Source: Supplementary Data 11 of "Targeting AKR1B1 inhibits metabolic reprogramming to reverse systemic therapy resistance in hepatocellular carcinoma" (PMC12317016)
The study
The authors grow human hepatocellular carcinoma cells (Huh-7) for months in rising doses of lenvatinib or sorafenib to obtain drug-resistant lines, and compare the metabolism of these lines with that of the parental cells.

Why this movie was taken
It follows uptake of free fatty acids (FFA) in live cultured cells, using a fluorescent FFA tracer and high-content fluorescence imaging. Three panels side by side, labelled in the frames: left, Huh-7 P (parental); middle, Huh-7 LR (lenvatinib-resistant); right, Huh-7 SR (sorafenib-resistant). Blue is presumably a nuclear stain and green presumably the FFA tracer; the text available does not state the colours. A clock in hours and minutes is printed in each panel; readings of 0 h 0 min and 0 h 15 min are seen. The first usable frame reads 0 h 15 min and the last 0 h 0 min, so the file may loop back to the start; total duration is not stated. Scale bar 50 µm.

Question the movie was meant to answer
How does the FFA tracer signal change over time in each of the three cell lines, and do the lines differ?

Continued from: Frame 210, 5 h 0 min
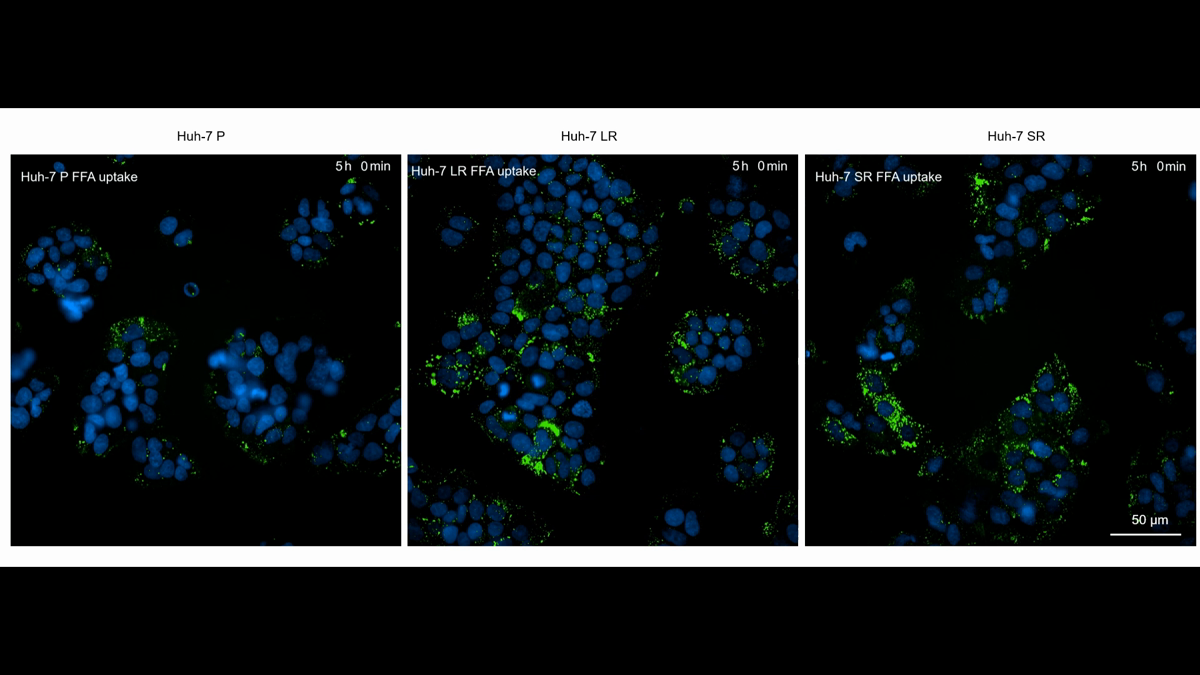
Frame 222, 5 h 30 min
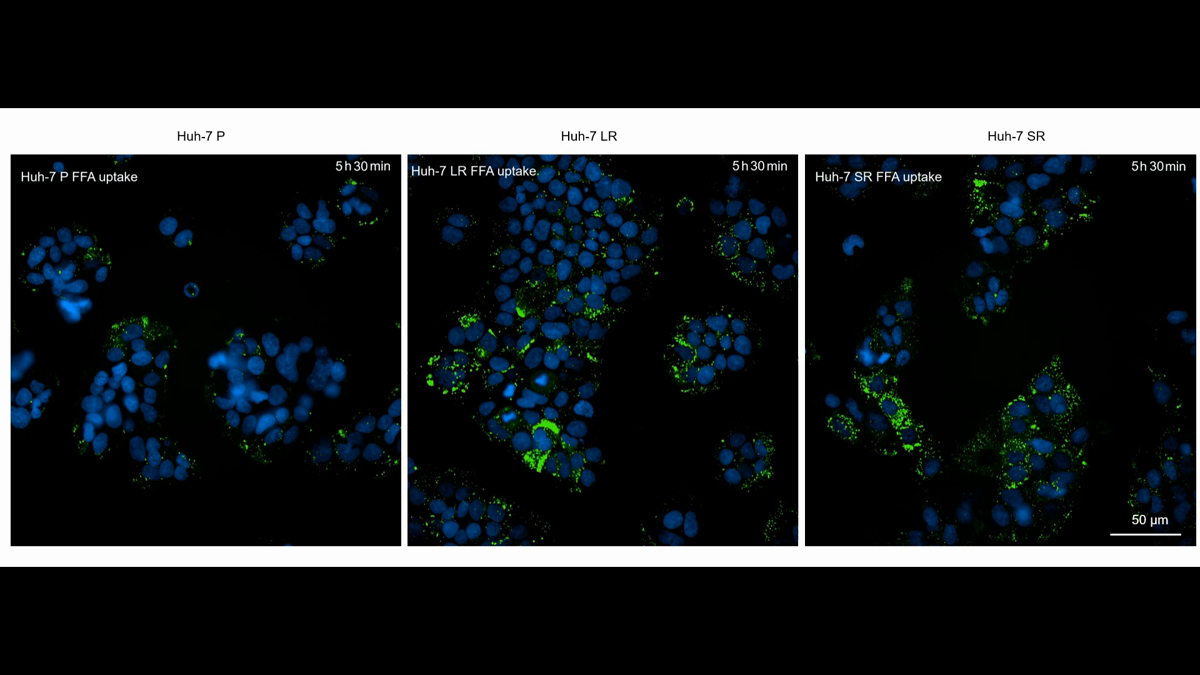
The cells of the bright sorafenib-resistant island hold their strand while redistributing tracer rather than clearly gaining more. The low-tracer cell beside the strand, marked by a weakly stained nucleus and a curved rim of puncta, stays in place, showing how differently neighbours in one island load. The larger SR island keeps adding puncta modestly toward its edges. In the thin, hazy cell on its flank, an oval void excludes tracer. It is most likely the nucleus: two nuclei in this flank lost most of their DNA-stain signal between about 45 min and 2 h 15 min, just as haze filled the cytoplasm, and the void followed. These cells probably spread thin and lose or bleach the dye faster than others.

Beside the compact SR island, the chromatin bar tilts but stays smooth and undivided 45 minutes after it formed, which fits a metaphase spindle rotating before anaphase. In the parental island, the plate that formed by 2 h 45 min is last sharp at 5 h 15 min, then broadens and dims by 5 h 30 min with no clear separation of chromatids.

Lenvatinib-resistant cells keep a dense arc and clump flanking the paired nuclei, no brighter than at 3 h 30 min, so their store remains near its plateau. Parental cells barely change in tracer.

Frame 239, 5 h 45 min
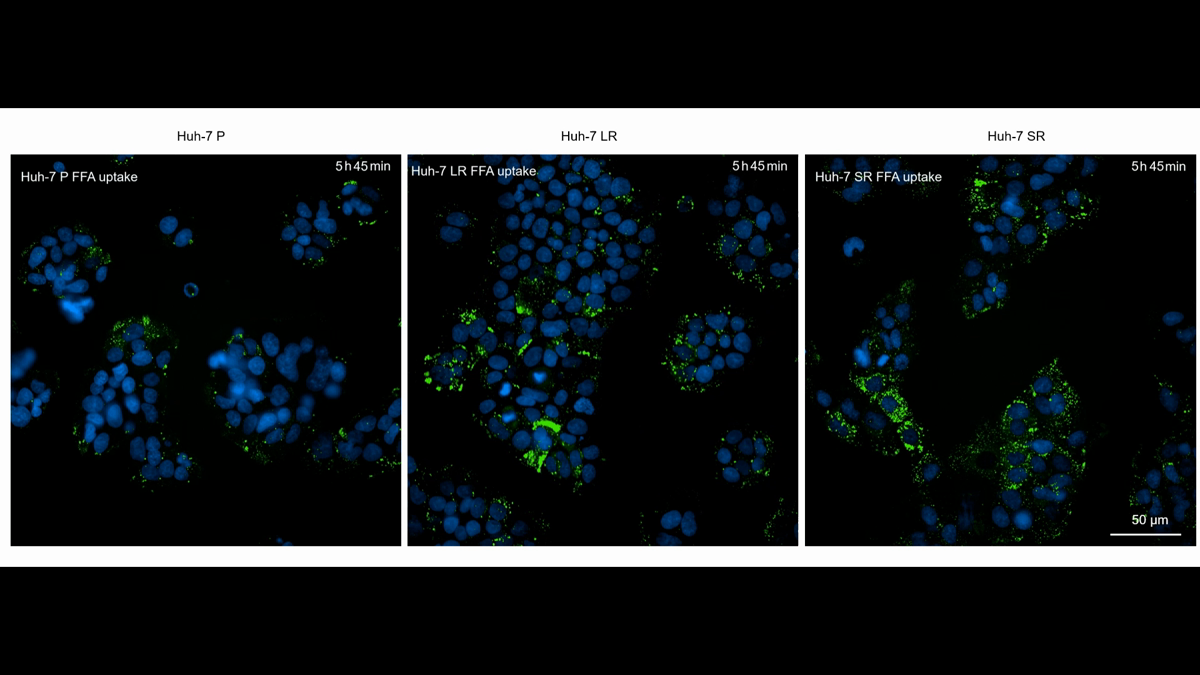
Lenvatinib-resistant cells mainly reshape around their stored tracer over these 15 minutes. Beside the paired nuclei in the large island the arc flattens into a band, so the cell is probably changing shape or being squeezed by neighbours, carrying its droplets or endosomes along. Tracer dims by about a quarter across the whole LR field at once, in every island, so this is probably a change of focus or exposure rather than lipid loss, and the narrower look of the opposite clump cannot be trusted as compaction.

Three compact chromatin figures nearby look more mitotic than dying: two are smooth and bar- or block-like, and one is heart-shaped inside a rounded, chromatin-free zone of cytoplasm. Faint diffuse tracer around two of them could be membrane label in rounded cells. None has separated its chromatin about two hours after condensing. In other cultured cells mitosis takes roughly 20 to 30 minutes and light exposure lengthens it (PMC10620154, PMC12738901), so delay or arrest is likely.

In sorafenib-resistant cells, the strand keeps its place beside the low-tracer cell, and the larger island's flanking haze persists. Parental cells stay weakly labelled, so their lag continues.

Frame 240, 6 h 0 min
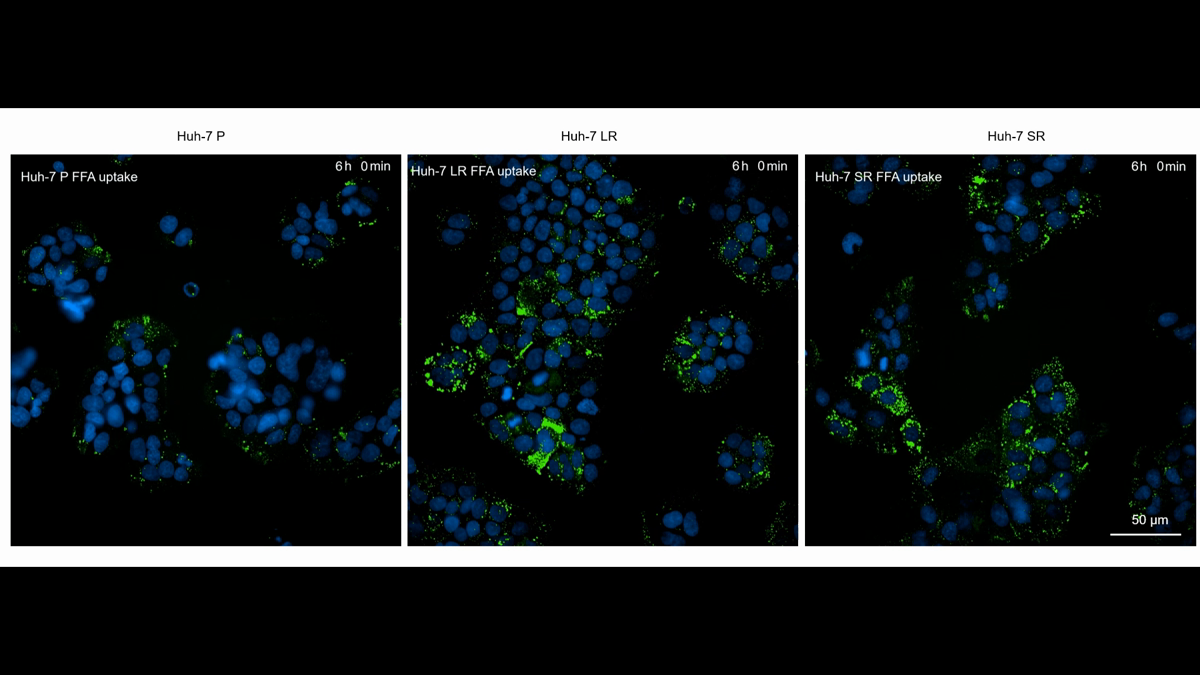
Lenvatinib-resistant cells hold about as much tracer as they did half an hour earlier: the field returns from its brief dimming to just above its 5 h 30 min level and stays within its range since 3 h 45 min. Their plateau therefore stands. In the large island, the flattened band and the opposite clump both remain dense around the paired nuclei. One exception to the plateau is a lobe of the island holding a cluster of overlapping nuclei, perhaps one multinucleate cell, where coarse puncta keep building a ring.

The heart-shaped chromatin in the large island becomes oblong and begins to dim, with faint diffuse tracer on both sides. This fits a tilted plate or the start of decondensation; no two separate sets are visible. The block-like plate nearby also starts to blur, while the bar stays sharp. The mottled nucleus at the island edge keeps its coarse texture, as it has throughout.

Sorafenib-resistant cells of the bright strand redistribute puncta into separate collars around individual nuclei, consistent with internal stores regrouping in each cell, and sorafenib-resistant cells as a whole still gain a little. Parental cells barely change and still lag.

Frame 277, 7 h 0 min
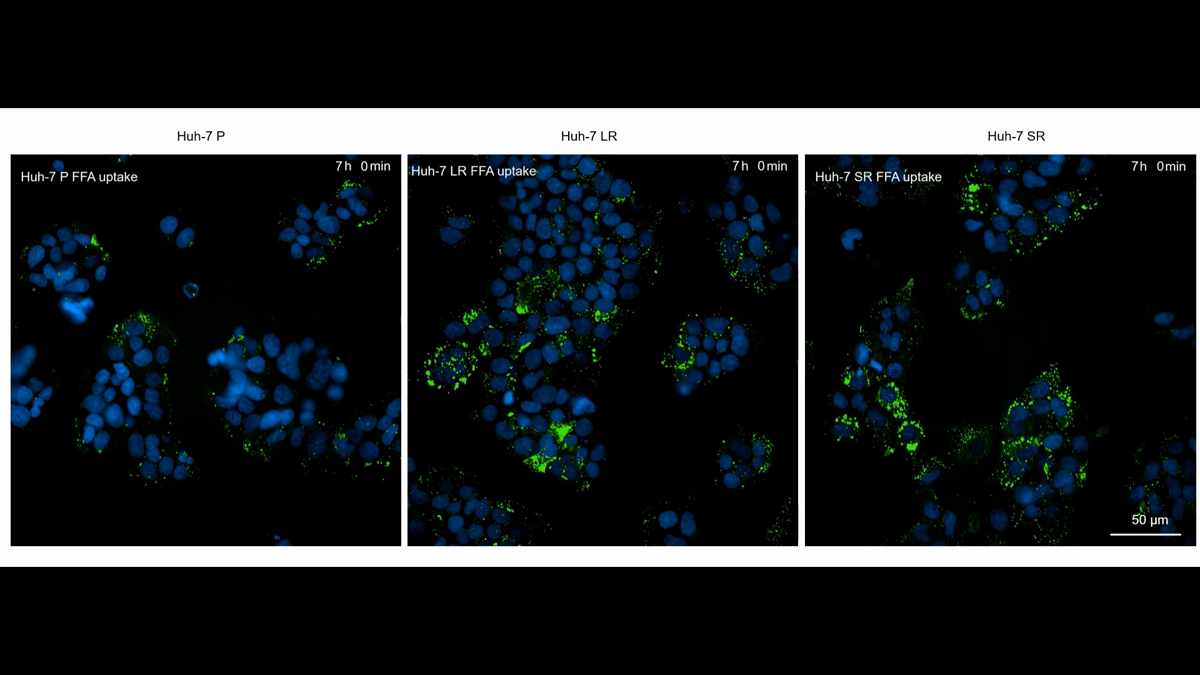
Sorafenib-resistant cells still add a little tracer over this hour while parental and lenvatinib-resistant cells stay near their plateaus. The gain lies mainly in a weaker SR island that is catching up; the strongly labelled SR cells keep similar collars of puncta around their nuclei, with no clear net clumping. The hazy cell beside the larger SR island draws in to a smaller patch around its faint nucleus, probably retracting thin cytoplasm, while the compact SR island extends a pointed, puncta-bearing tip.

In lenvatinib-resistant cells, the round island retracts its lower, puncta-rich rim by 6 h 30 min, packing tracer to one side as a blurred nucleus bulges out, probably in a cell rounding up.

Mitosis goes wrong or stays delayed in several cells. In the large LR island, the oblong figure dims into an interphase-like nucleus with a side lobe, and the block-like plate blurs into an unequal pair of faint masses, without two clear daughters. Exit without proper division is a likely reading, although a daughter could lie out of focus. The LR bar and the SR bar stay condensed and undivided about three hours after they condensed. The mottled LR nucleus becomes lobed, brighter and out of focus. Parental cells remain weakly labelled apart from one edge region.

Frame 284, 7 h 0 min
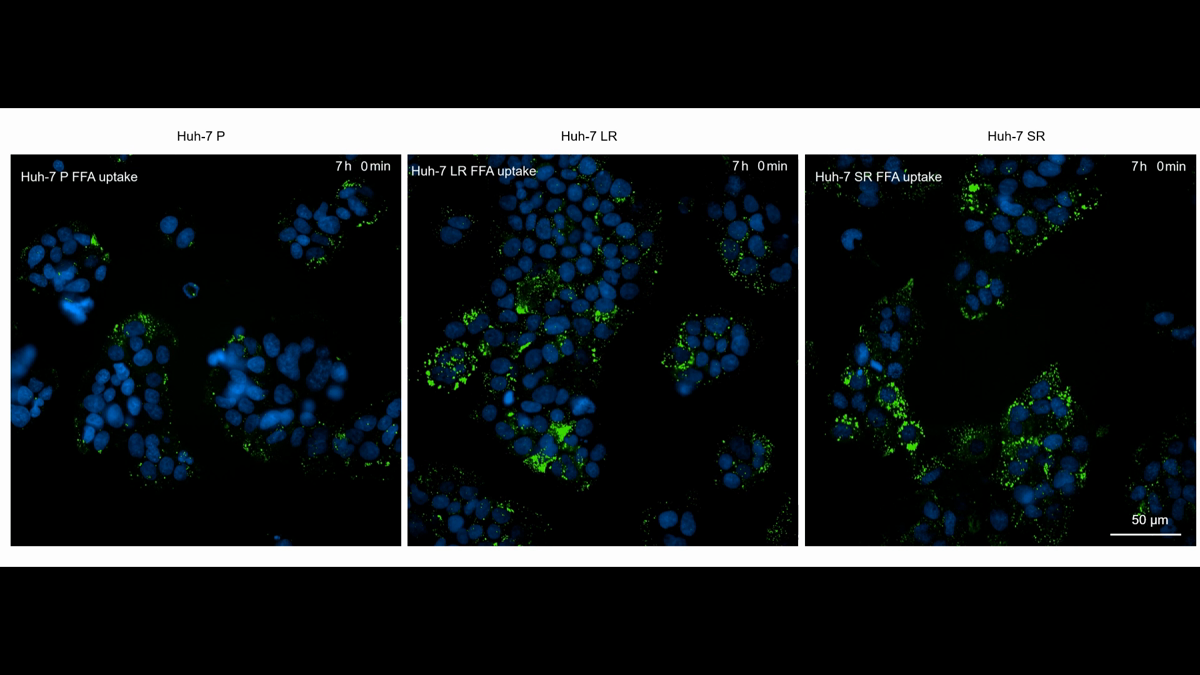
The cells did not visibly change: the clock stays at 7 h 0 min, and every nucleus and tracer punctum keeps its place. This is one recorded time point held on screen, so it cannot show whether uptake has stopped.

The still does show that parental cells are uneven rather than uniformly poor accumulators. At one island end, the region that carried the first parental arc keeps a cap of many fine puncta around its nucleus, probably endosomes or small lipid droplets, while crowded interior cells hold few. The cap is about a quarter weaker than at 3 h 30 min to 4 h 15 min, so this store is not growing; redistribution, loss of tracer or a focus change could each explain that. Several parental nuclei in the neighbouring island are blurred and overlapping, probably because cells are mounded, so some tracer there may be out of focus and the parental lag slightly overstated.

The isolated chromatin ring bears a few puncta, which could be retained or surface-bound tracer on a dying cell. A nucleus at the lower parental island edge is split into small round lobes. It was already lobed within the first hour, after a bright condensed bar, which favours a multilobed nucleus left by faulty mitosis over recent apoptotic fragmentation.

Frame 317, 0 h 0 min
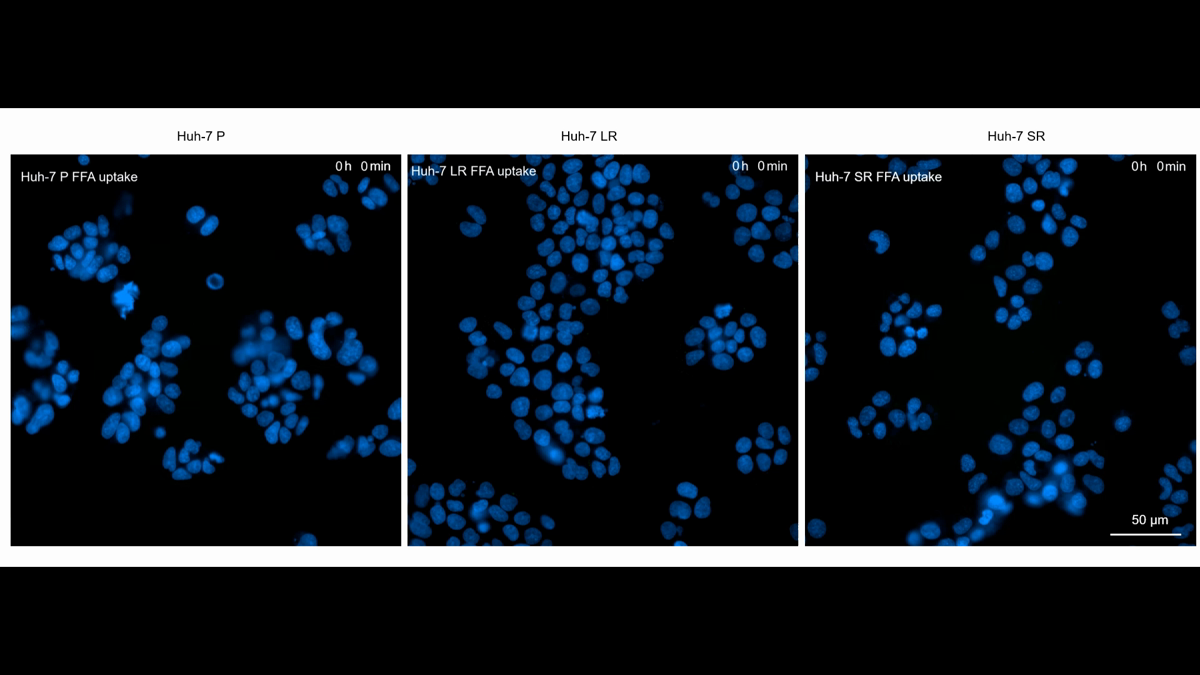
Fatty acid stores change little up to 7 h 15 min. The strongly labelled sorafenib-resistant cells keep similar collars around their nuclei, the weakened parental edge cap persists, and the parental lag remains. In the large lenvatinib-resistant island, the chromatin bar that had stayed condensed since 3 h 45 min now appears as two bright lobes side by side. This could be anaphase at last, after about three and a half hours, or a bar breaking up; no later time point decides it. The sorafenib-resistant bar is still single.

The recording ends there and the file restarts at 0 h, so the cells do not lose their lipid. At this baseline all three lines lack almost any tracer signal, so the later puncta are acquired label rather than autofluorescence, and the resistant lines' lead builds from a similar start.

Nuclei are brighter at 0 h in every line, so the DNA dye probably bleaches or leaks out later. The ragged parental chromatin, the ring and the mottled lenvatinib-resistant nucleus are already present, so lipid loading did not cause them. A bright, condensed bar at the lower parental island edge is the same nucleus that turns lobed within the first hour, so this apparent mitotic failure also began before visible lipid uptake.

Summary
Huh-7 cells take up fatty acid across the plasma membrane. Acyl-CoA synthetases on internal membranes trap it (PMC3467455) for membranes, triglyceride droplets or oxidation, so tracer signal reports entry plus retention minus loss. At 0 h all three lines are almost unlabelled. Faint puncta appear by 0 h 15 min, mainly around lenvatinib-resistant (LR) islands. By 1 h 15 min LR rims and one sorafenib-resistant (SR) island are strongly labelled, while parental cells show mainly one arc at an island end. From about 1 h 30 min to 3 h, puncta gather into collars, arcs and clumps beside nuclei, favouring internal compartments, probably droplets or endosomes. LR cells then level off at about 3 h 15 min to 3 h 45 min and parental cells at about 4 h, whereas SR cells keep gaining, ever more slowly, to the end at 7 h 15 min. Rearrangement of the stores follows cell movement and shape change. Brief dips and rises across the whole LR field after 4 h are probably imaging, not lipid turnover.

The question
Partly answered. Tracer rises in all three lines from a similar dark baseline (0 h), and both resistant lines accumulate more than parental cells. LR leads earliest and most widely (0 h 15 min, 1 h 15 min). SR is patchier but, per stained nuclear area at 0 h, overtakes LR at about 5 h. By 7 h 15 min both resistant lines hold roughly four to five times the parental amount. Parental cells label later and stay weaker, despite one well-labelled edge region. The final LR and SR ranking is not secure, because islands differ as much as the lines do. With one field per line, mounded cells and unknown display scaling, the movie shows greater net accumulation, not its cause: faster entry, stronger trapping or slower oxidation. In other sorafenib-resistant HepG2 and HuH7 lines, lipid droplets build up as fatty acid oxidation falls (PMC9706585), so the last is plausible.

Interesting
Edge cells load more than crowded interior cells, especially in LR islands (1 h 15 min, 5 h). This could reflect exposed membrane, polarised transport or cell state. The pattern is fairly certain, the cause is not. Test with confocal stacks, a membrane marker, CD36/FATP staining and varied density.

Strongly labelled SR cells form a strand by 5 h while a low-tracer neighbour stays beside them. Lipid-loaded cells may be more motile. Movement is fairly certain, a link to lipid is speculative. Test by tracking cells with droplet markers, with and without acyl-CoA synthetase inhibition.

Plate-like chromatin appears in all three lines (parental from 2 h 45 min, LR from 3 h 30 min, SR from 4 h) and stays undivided for two to three hours; two LR figures fade without clear daughters, and one LR bar becomes two-lobed only at 7 h 15 min. RPE1 and CHO cells normally finish mitosis in about 20 to 30 minutes, and light, especially near-UV, prolongs it (PMC10620154, PMC12738901). Dye plus illumination is therefore a likely cause, and lipid load an unlikely sole one, because the poorly labelled parental cell does it too. Confidence is high for delay, low for cause. Test with histone, tubulin and caspase reporters, plus no-dye, no-tracer and low-light controls.

